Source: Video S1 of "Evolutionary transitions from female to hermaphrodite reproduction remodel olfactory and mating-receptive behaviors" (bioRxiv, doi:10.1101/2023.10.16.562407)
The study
The authors compare mating behaviour in closely related Caenorhabditis nematodes that have either males and females or males and self-fertilizing hermaphrodites. They pair animals of different species, ages, mating histories and genotypes, film them, and score how the female or hermaphrodite behaves towards the male.

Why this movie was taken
It is part of the basic description of behaviour in a male/female species. It shows one adult male and one virgin adult female of wild-type Caenorhabditis wallacei (strain JU1873) on an agar plate with a lawn of E. coli OP50 food. In these assays animals were normally 1-day adults, kept apart by sex since the last larval stage. There is one panel, in greyscale transmitted light with no fluorescent marker, taken with a 10x air objective and an EM-CCD camera. Females are about 1 mm long. The movie plays at real speed (1x); no clock or scale bar is visible in the frames supplied.

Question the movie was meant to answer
How do the female and the male each move and hold their bodies during an encounter, and does either animal's behaviour change over time?

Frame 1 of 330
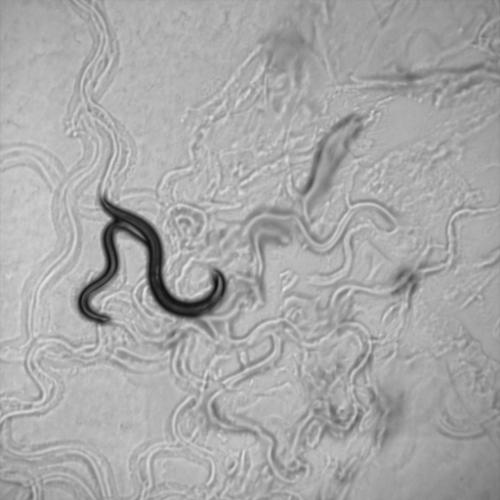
Two nematodes with different jobs in mating have met on their bacterial food. The thicker animal is probably the female, her girth filled by gut and gonad, with a tail that narrows to a spike. The slimmer one is probably the male, and its blunt far end fits his copulatory tail.

Both crawl by alternating dorsal and ventral muscle contractions, which pass as bends along the body and leave the grooves in the lawn. In *C. elegans*, a male that touches a mate presses the underside of his tail against her, backs along her body, turns at her ends, stops at the vulva, inserts his spicules and transfers sperm. Sensory rays and other tail neurons guide these steps. A *C. wallacei* female cannot self-fertilize, so she needs his sperm, and her movement can help or hinder him. The experiment asks whether she flees, ignores him or holds still, and whether that changes.

At this moment they are in contact, but not copulating. The male's slender end, probably his head, lies against her posterior half, while his presumed tail is free. She holds a deep S-bend with her presumed head curled. One frame cannot show whether she is crawling or paused.

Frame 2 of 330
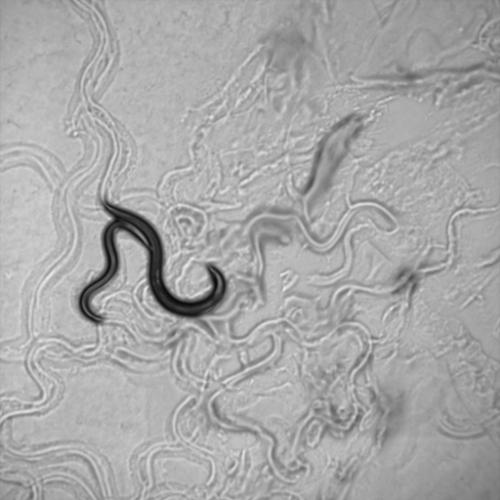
The female is crawling forward, which settles what frame 1 could not show. Her curled end pushes on around its curve while her spiked tail withdraws down its groove, by a few percent of her body length. This supports the head and tail assignments. Her S-bend stays almost in place on the agar as her body slides through it, as expected when dorsal and ventral muscles contract alternately and the wave passes backward along her at about the speed she advances. So male contact has not made her hold still at this moment.

The male moves too: his free end draws in along his own curve while his slender end slips slightly farther along her flank. If that end is his head, he is crawling forward after her and has not begun scanning with his tail. If it is his tail, he is backing along her; the tapered shape makes the first more likely, but not certain. There is no sign of vulval docking.

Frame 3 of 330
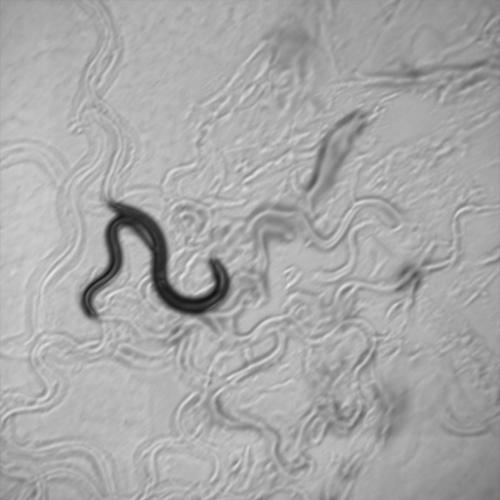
Both animals are still moving forward slowly, with the male following along the female's posterior. Relative to the tracks in the lawn, which shifted slightly with the plate, her head advances round its curl by about 2% of her length. Her tail draws in by a similar amount or less, and her S-bend hardly changes. So she is still creeping forward, neither fleeing fast nor fully still. One small step is too little to call slowing.

The male moves more: his free end withdraws around its hook by perhaps 5% of his length. The frame is out of focus, so the narrower look of the gap between his slender end and her flank does not show that more of his body lies against her. The movement fits a male following forward by touch, probably using head contact and chemical cues from her, as in *C. elegans*. Backing along her tail-first, with the ends misassigned, remains possible. His presumed tail stays off her, so scanning has not visibly begun.

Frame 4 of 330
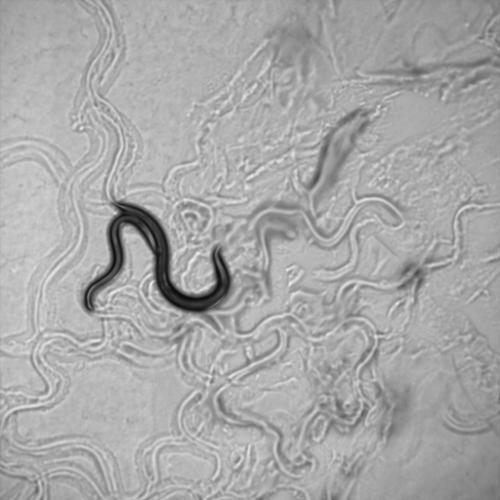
The male keeps crawling forward along the female, head first, and has not begun to search for the vulva. His free rear end draws in along its own groove by roughly 5% of his length, while his slender leading end slips slightly toward her midbody. His body follows through its own bends, as it does when body-wall muscles drive forward crawling. In sharper focus, the free end is narrow and pale-centred and shows no open copulatory fan, so its identity as a tail rests mainly on this direction of travel; tail-first backing is not strictly excluded. A clear slit still separates his front end from her flank. In *C. elegans*, scanning starts when the male presses the underside of his tail to a mate, and here that end touches only the lawn.

The female straightens her curled head and extends it several percent of her length, but her tail and main bends barely shift against the tracks. Much of this is probably unbending of head and neck muscles rather than whole-body crawling. She is not fleeing, but she is not immobile either.

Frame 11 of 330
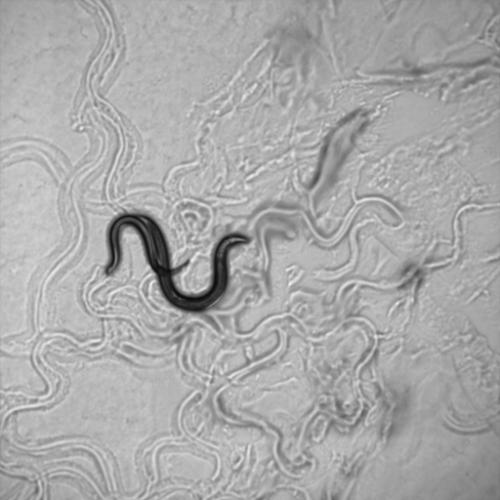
The female resumes whole-body forward crawling, so contact has not yet immobilized her. Her head extends and bends away from the curl while her tail advances past the upper bend, each by very roughly 15% of her length. Her U-bend stays almost fixed on the agar, as when a muscle wave travels backward through the body.

Her slimmer partner crawls forward through his own bends, drawing his free rear end in by about a fifth of his length and leaving its groove empty. His front end crosses her flank and emerges on the far side, growing steadily longer. Its fine, tapered tip fits a male's head, seen partly out of focus as he crosses her, while his trailing end begins to look blunter, as a copulatory tail does from the side. He is therefore probably crossing over her with only head and body contact. His tail still touches nothing but the lawn, so he has not started scanning, and whatever she senses from him at this point does not come from his copulatory organs.

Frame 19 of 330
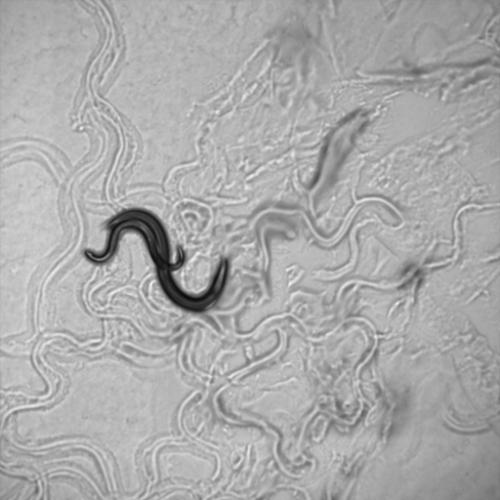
The female has reversed: after crawling forward, she now backs tail-first through her own bends. Her presumed head straightens and slips back down toward the U-bend by roughly 15% of her length, while her rear slides out over the upper bend. In *C. elegans* such a switch comes from backward command interneurons, including AVA, driving A-type motor neurons; here, the male's touch may have triggered it, but a spontaneous reversal would look the same. She is still neither immobile nor fleeing.

The male has mostly stopped advancing. His head stays across her flank at about the same exposed length, then curls sharply back from a nearly straight posture late in the interval, probably a search movement or the start of a head turn. His tail swings outward over the lawn and hooks into a short curl with a clearly blunt tip, which supports its identity as the copulatory end. The hook may be a ventral flexion of the tail as he responds to contact with her, but the tail is not against her body, so neither scanning nor vulval docking has begun.

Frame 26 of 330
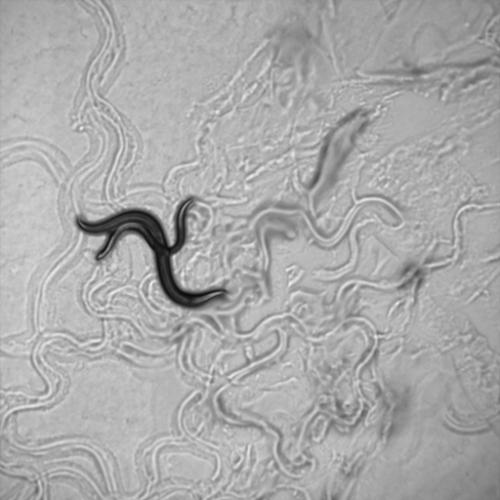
The thicker, presumed female animal keeps sliding rear-first, so contact has still not immobilized her. Her presumed tail extends beyond the upper bend by about 15% of her length, while the bends barely shift on the agar, as in sustained backward crawling. Her other end swings outward and opens the U-bend, so part of that change is probably muscle relaxing or bending the other way.

The slimmer male slides past her in the opposite direction, crawling forward across her again. His blunt tail unhooks and draws in along the lawn, while his head roughly doubles its exposed length on the far side, uncurls and flexes its tip the other way. A scanning *C. elegans* male keeps his tail pressed to his mate and leads with it, so this free, exploring front end and trailing tail mark searching rather than scanning. The bodies still cross and touch, but his tail has not contacted her and vulval docking is not visible.

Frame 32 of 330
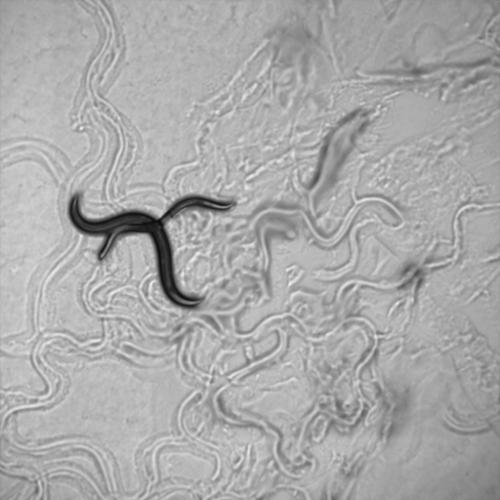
The thicker, presumed female keeps sliding rear-first beneath the male's touch, so contact has still not made her hold still. Her leading end advances by very roughly 12% of her length and curls into a new bend, while her other end, with the pale throat region of a head, first hooks inward and is then drawn along. Such a fresh bend at the leading tail fits a locomotor wave starting there and travelling toward the head, as in backward crawling.

The slimmer male has stopped sliding past her. His short, blunt tail stays almost fixed on the agar, while his long free head end hooks, then swings outward and straightens. It gains exposed length largely because his body peels away from her flank, shortening their contact. These sweeping bends probably reflect head searching. His tail tip is still off her body, so she is being touched only by his trunk, and docking is not visible.

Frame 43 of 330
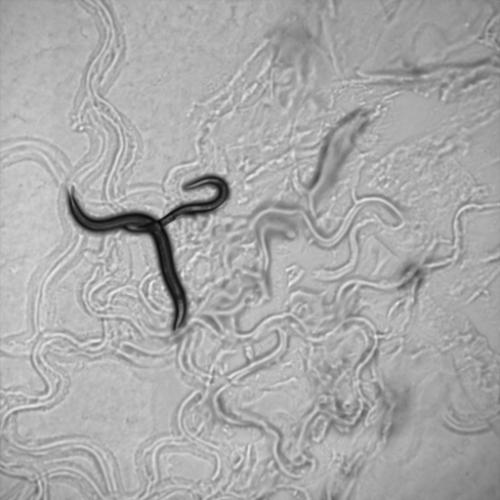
The male brings his tail against the female's body for the first time, the contact that starts vulval search in *C. elegans*. He crawls forward across her, which draws the tail in: his long free head end curls tightly back and keeps lengthening through the new bend, gaining perhaps a fifth of his body length, while his short, blunt tail withdraws from the agar until only a sliver shows along her edge, near midbody. A bend that starts at the head while the body follows through it fits forward crawling with a sharp head turn. Sensory rays in the tail probably detect her cuticle now. The vulva is also near midbody, but docking is not resolved.

The female largely stops sliding. Her bends stay in place, and her spiked tail uncurls with little net advance. Her head swings and straightens, so most of her movement is local bending. This could be the start of quiescence in response to the male, or only a pause between bouts of crawling.

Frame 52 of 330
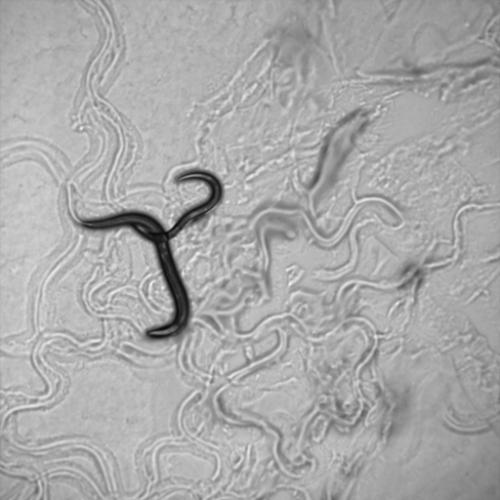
The female has resumed crawling forward, so the near-standstill I saw last was a pause between reverse and forward movement, not the start of lasting quiescence. Her spiked tail steadily withdraws down its own groove by about 15% of her length, leaving the track empty, while her presumed head advances by a similar amount and bends sharply. In *C. elegans*, such a change reflects a switch from A-type to B-type motor neurons driving the body-wall muscles. Male contact has still not immobilized her.

The male is partly carried along. His crossing point shifts with her, but less far than she slides, so the contact falls slightly closer to her tail. His short end remains as a curved loop against her flank, probably his tail flexed ventrally to hold on. His presumed head keeps its hook, which opens a little, with no clear gain in exposed length, so his own forward crawling has largely stopped. Her movement probably hinders scanning; vulval docking is not resolved.

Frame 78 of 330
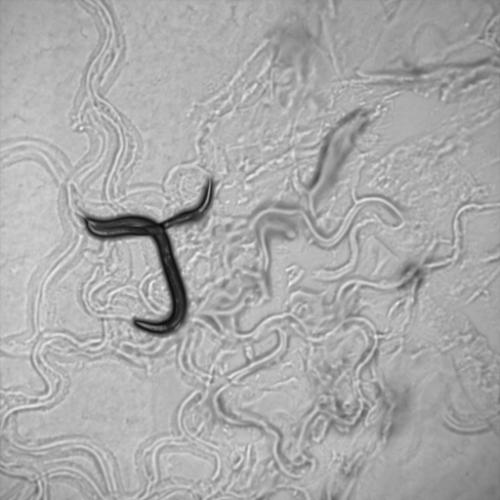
The male is now backing tail-first along the female's posterior half, in a way that resembles vulval scanning. His presumed head unhooks and draws in by roughly a third of its exposed length, while his other end advances along her flank from the short loop near midbody. He ends up lying beside her, with a blunt tip next to her tail spike. In *C. elegans*, sensory rays keep the tail pressed to the mate during this backing, and that probably guides him here. He is moving away from the vulva at midbody, so to find it he would probably need to turn at her tail. No turn or docking is visible yet.

The female first pushes her head out and draws in her tail slightly, then reverses, withdrawing and recurling her head while her tail slips back into its groove. These opposing movements nearly cancel, and her main bends stay in place. She is neither fleeing nor clearly quiescent, though her tail hardly moves late in the interval.

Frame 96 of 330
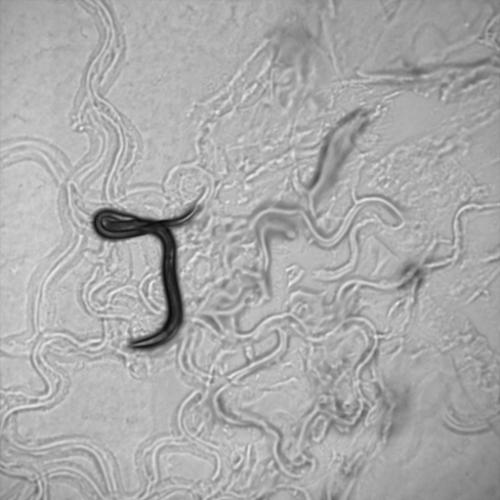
The male is probably making the turn I anticipated: he backs to the female's tail tip, curls his own tail around it and starts along her other side, which leads back toward the vulva. A tight hook forms beside her tail spike and grows into a closed loop that stays at her end. Meanwhile his presumed head draws down its own groove, losing roughly a third to half of its exposed length, mostly late. In *C. elegans*, this turn depends on sensory rays detecting the mate's end and diagonal muscles flexing the male tail ventrally. The female curling her own tail is a less likely alternative, since the loop grows as he backs. Where his tail tip now lies is not resolved, nor is docking.

The female first crawls forward, straightening her head outward as her tail spike leaves its groove. Her head then swings around and partly withdraws. She is still not quiescent, but her movement no longer dislodges him.

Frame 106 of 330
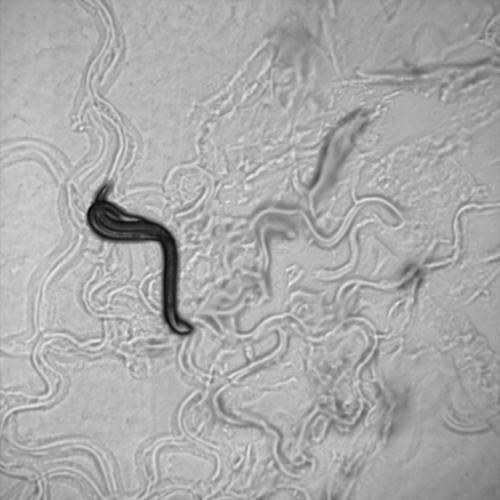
The male keeps backing tail-first until almost his whole body lies against the female, which fits a turn at her tail followed by scanning along her other side. His presumed head slides steadily down its own groove, leaving the track empty, and then merges with her flank near the upper bend. The two bodies now lie side by side, while the loop around her rear persists. His tail is probably moving back toward her midbody and vulva, but its tip is hidden, so neither vulval arrest nor spicule insertion can be claimed.

The female probably reverses briefly: her head draws in as a pointed tip, likely her tail spike, pops out beyond the loop partway through the interval. A male tail slipping off her is a less likely alternative. Afterward that tip and her main bends hardly move, while her head hooks the opposite way. Her locomotion has thus nearly paused while her head remains active, too briefly to call sustained quiescence.

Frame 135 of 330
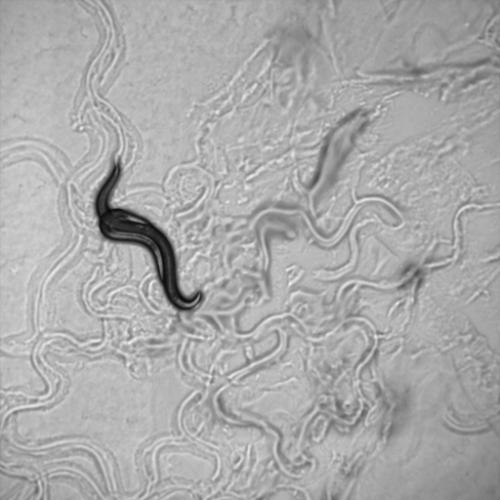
The female switches from a short forward advance to backward crawling, so she is not quiescent even with the male looped around her. Her head first straightens and extends while her tail tip sinks slightly into the loop. Her tail then slides out by very roughly 15% of her length, mostly in the middle of the interval, as her head withdraws and finally curls. The emerging part is thick and tapers to a point, supporting its identity as her tail rather than a slipped male tail.

The male's loop stays almost fixed on the agar while she slides through it. He therefore now crosses her rear body ahead of the tail tip, and her own backing, more than his scanning, has probably shifted his contact toward her midbody. That might bring the vulva closer to his tail, but his tail tip is hidden and docking is not visible. A slit opening along her flank probably marks his anterior body peeling slightly away; he has otherwise stopped backing noticeably.

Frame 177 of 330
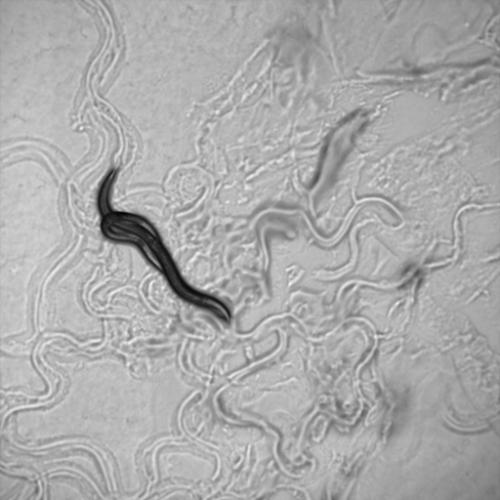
The male is scanning along the female's second side, and his tail is approaching her midbody. The blunt transverse edge that is probably his tail works its way toward her head in steps, covering about 8% of her length along the agar. Up to half of that may be her own creep carrying him, but the rest is his backing. His loop around her rear keeps its shape, and his separated anterior strand along her flank shortens slightly and bows outward. In *C. elegans*, such a search ends when tail sensilla detect the vulva; neither arrest there nor spicule insertion is resolved yet.

The female's whole-body crawling has slowed strongly while her head stays active, the nearest she has come to holding still under the male. Her tail tip draws in by only about 3% of her length. Her head uncurls, then flicks to one side and hooks to the other, so most of its outward extension comes from the head and lower bend straightening. Females of other male/female species, *C. remanei* and *C. brenneri*, slow down while touching a male (PMC12843523). This could be such a response, but lower locomotor drive without male influence would look similar.

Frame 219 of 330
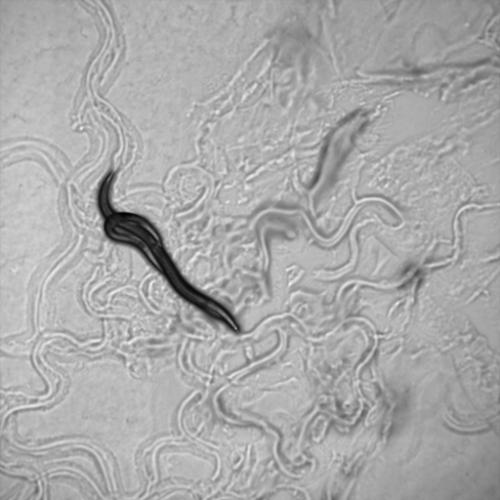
The male's tail halts near the female's midbody, and soon afterwards she becomes almost motionless, the strongest sign of quiescence so far. The blunt edge that is probably his tail backs a last 2% or so of her length and stops at about frame 190, close to halfway along her body, where the vulva should lie. His loop keeps its shape around her rear. This fits the arrest of backing that follows vulva detection in *C. elegans*.

Her tail tip draws in only a percent or two of her length, and her head makes one last movement, unhooking and straightening outward at about frames 189–198. Then, for about the second half of the interval, head, bends and tail all hold their places. Earlier pauses left her head sweeping; this time head and body-wall movement fall together, suggesting a general drop in motor drive. Because her stillness follows his halt, tail contact at the vulva may cause it, but a spontaneous pause is not excluded, and her stillness would in turn make it easier for him to hold that position. Spicule insertion and sperm transfer are not resolved, so he may only be pausing.

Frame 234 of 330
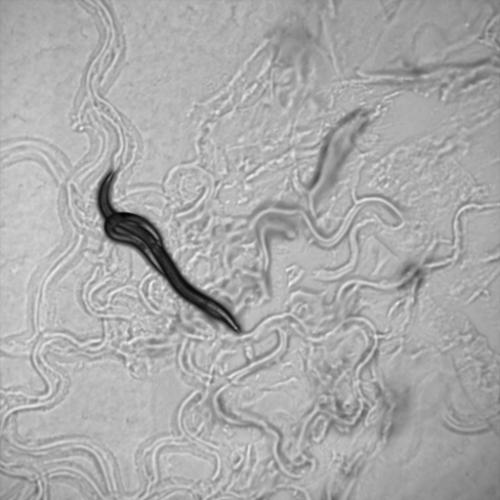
Both animals stay locked in place, so the female's stillness now looks like a sustained state rather than a brief gap between bouts of crawling. Her head, body bends and tail spike hold their positions throughout, with no head sweeps. Added to the second half of the previous interval, this is her longest whole-body stillness so far. That strengthens the case for male-associated quiescence, probably through reduced drive to head and body-wall motor neurons, although one encounter cannot prove that he caused it.

The male also keeps his loop around her rear, and his presumed tail edge stays near her midbody without sliding. Such a prolonged halt fits a male holding at the vulva better than one still scanning. In *C. elegans*, spicule prodding, insertion and sperm transfer follow this arrest, but none can be resolved here, so how far copulation has progressed remains unknown.

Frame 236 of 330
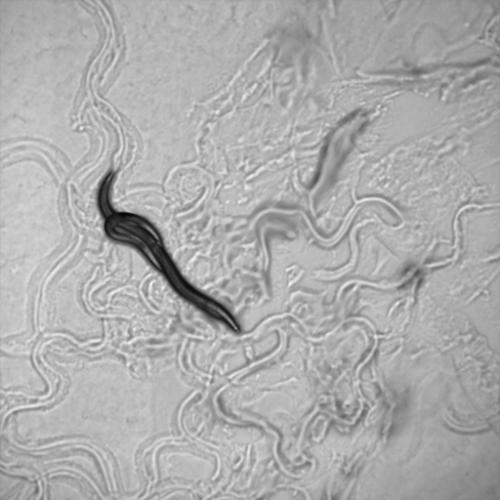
Neither animal visibly changes over these two frames. The female's head, body bends and tail spike stay where they were against the lawn tracks, and the male's loop and the edge near her midbody that is probably his tail do not slide. Her stillness therefore continues, but so brief an interval adds little to the evidence that it is lasting or caused by the male.

She keeps her shallow bends rather than changing shape, which fits body-wall muscles holding a steady posture without a travelling locomotor wave. The male's unchanged grip is compatible with holding at the vulva, probably by sustained tail flexion. Small spicule movements or sperm flow could be under way without being resolved here, so his stillness does not show whether copulation has begun.

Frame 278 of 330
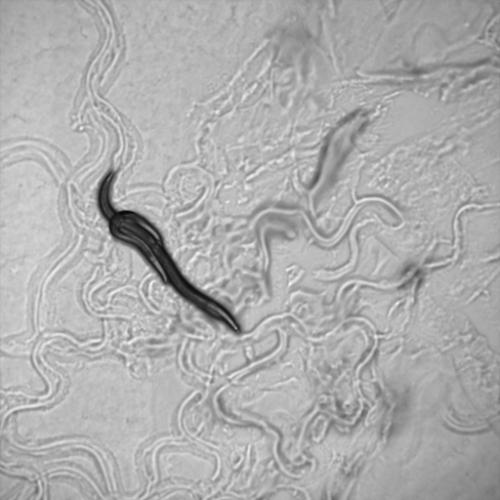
The female remains quiescent while the male makes a small adjustment, so her stillness survives movement of his body against her. Her head, bends and tail spike stay in register with the lawn tracks throughout, with no head sweeps. Reduced drive to both head and body-wall motor neurons still fits best; one pair cannot prove that he causes it.

The male's loop slips toward her midbody by about 2% of her length, mostly in the first half of the interval, then holds. His opposite limb, probably his anterior body, slides several percent farther along her flank, and its narrow end, probably his head, finally stands slightly clear of her. Meanwhile the edge I take to be his tail barely moves near her midbody. Such a fold rolling around a fixed end suggests that his tail is anchored while the rest of him shifts, as expected if he is holding at the vulva. Spicule insertion and sperm transfer are still not resolved.

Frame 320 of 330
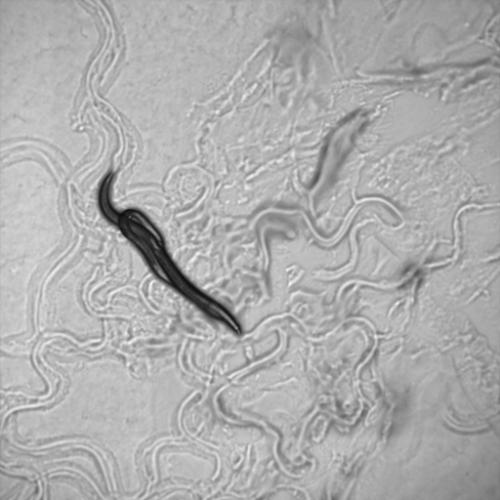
The female stays quiescent even as the male shifts his body again. Her head, bends and tail spike move by no more than about 1% of her length against the lawn tracks, with no head sweep or travelling wave. She has now held still for roughly the last third of the movie, after crawling both ways under his touch earlier. A brief spontaneous pause therefore becomes less likely, though one pair cannot show that he causes it.

The male first brings his presumed head back against her flank. Later, his loop slides toward her midbody by about 5% of her length, mostly near the end, and both limbs bow away from her. The edge that is probably his tail barely moves, so he seems to be bending and pushing against an anchored tail rather than resuming scanning. This fits continued holding at the vulva, perhaps during spicule prodding or insertion, but neither these nor sperm transfer is resolved.

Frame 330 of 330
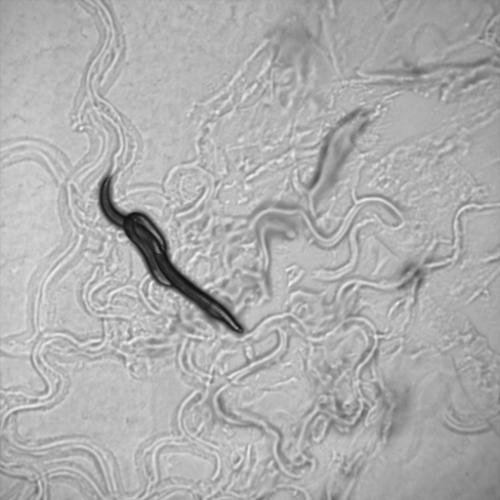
The female stays essentially quiescent to the end of the movie, while the male flexes harder against her. Her head holds its place with no sweep. Her midbody bends slightly and her tail spike draws in by roughly 2% of her length, mostly late. Without any head advance or travelling wave, the male probably pushes and pulls her passively; a weak contraction of her own body-wall muscles is also possible.

The male's loop slides another 2% or so toward her midbody and his bowed limbs stand farther off her flanks. The edge that is probably his tail shifts only slightly, so his body still seems to buckle against a held tail, as in continued effort at the vulva. Insertion and sperm transfer remain unresolved.

Across the encounter, she crawled forward and backward under his touch, then became still after he turned and settled near her midbody. That order fits male-induced quiescence, but one pair without a control cannot show cause.

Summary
A *C. wallacei* female needs male sperm, so mating depends on her movement and his tail-guided search. Times are frame numbers, because no clock is shown.

The thicker animal, probably the female, crawled under male contact by sending bends along her body: forward (to about 13), backward (about 14–32), then forward again (by 52). The slimmer, probable male first crawled forward across her, head leading, with his blunt tail on the lawn. His tail first pressed against her near midbody at about 36–43.

By 78 he was backing along her posterior, and by 96 he had probably turned around her tail, where his body formed a loop. In *C. elegans*, sensory rays guide these steps. Her own backing through the loop (106–135), followed by his backing, brought his probable tail to her midbody, where it stopped at about 190.

Her locomotion had slowed by 177. Her head stopped at about 200, and she stayed still to 330 apart from small, probably passive shifts. His probable tail stayed near her midbody while his body flexed, which fits holding at the vulva. Insertion and sperm transfer were not resolved.

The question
The movie answers this largely, for one pair. Both animals change. The female crawls with deep bends and an active head (1, 19, 78), then becomes motionless with shallow bends (219, 330). The male moves from head-first crossing (11–32), to tail contact (43), backing along her (78), a probable turn at her tail (96), scanning up her other side (135–190), and finally a looped hold near her midbody (190–330).

Her stillness outlasts her earlier pauses and begins just after his tail halts, supporting quiescence induced by the male, perhaps by vulval contact. The movie does not show that he caused it, and her crawling was already slowing during his final approach. Sex and end assignments come from body shape and movement, and copulation itself is unresolved.

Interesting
1. Neither his early body contact nor more than 100 frames of tail contact and scanning stilled the female; her head stopped only about ten frames after his tail halted at her midbody. The trigger may be local, such as vulval contact, or may build up with contact time. The order is fairly sure, the cause a guess. Males lacking spicules or sperm, or females with vulval cells ablated, could separate these.

2. Her head stopped along with her body, she held a shallow posture, and male pushing did not rouse her. This resembles an active stop with muscle tone kept: in *C. elegans*, driving the RIS neuron halts locomotion while body posture is held (PMC6736843). Whether it is also sleep-like is unknown. The behaviour is clear; the mechanism is speculative. Head touch could test arousability, and imaging or silencing the RIS and ALA counterparts could test the circuit.

3. The male's loop slid toward her midbody by about 5% of her length (278–330) while his probable tail moved 2% or less, mostly in the last frames, when her own rear was drawn in by a similar amount. He may be bracing against a tail anchored to her during spicule prodding. I am moderately sure of anchoring, less of prodding. Higher magnification with labelled spicule muscles and sperm would test this.

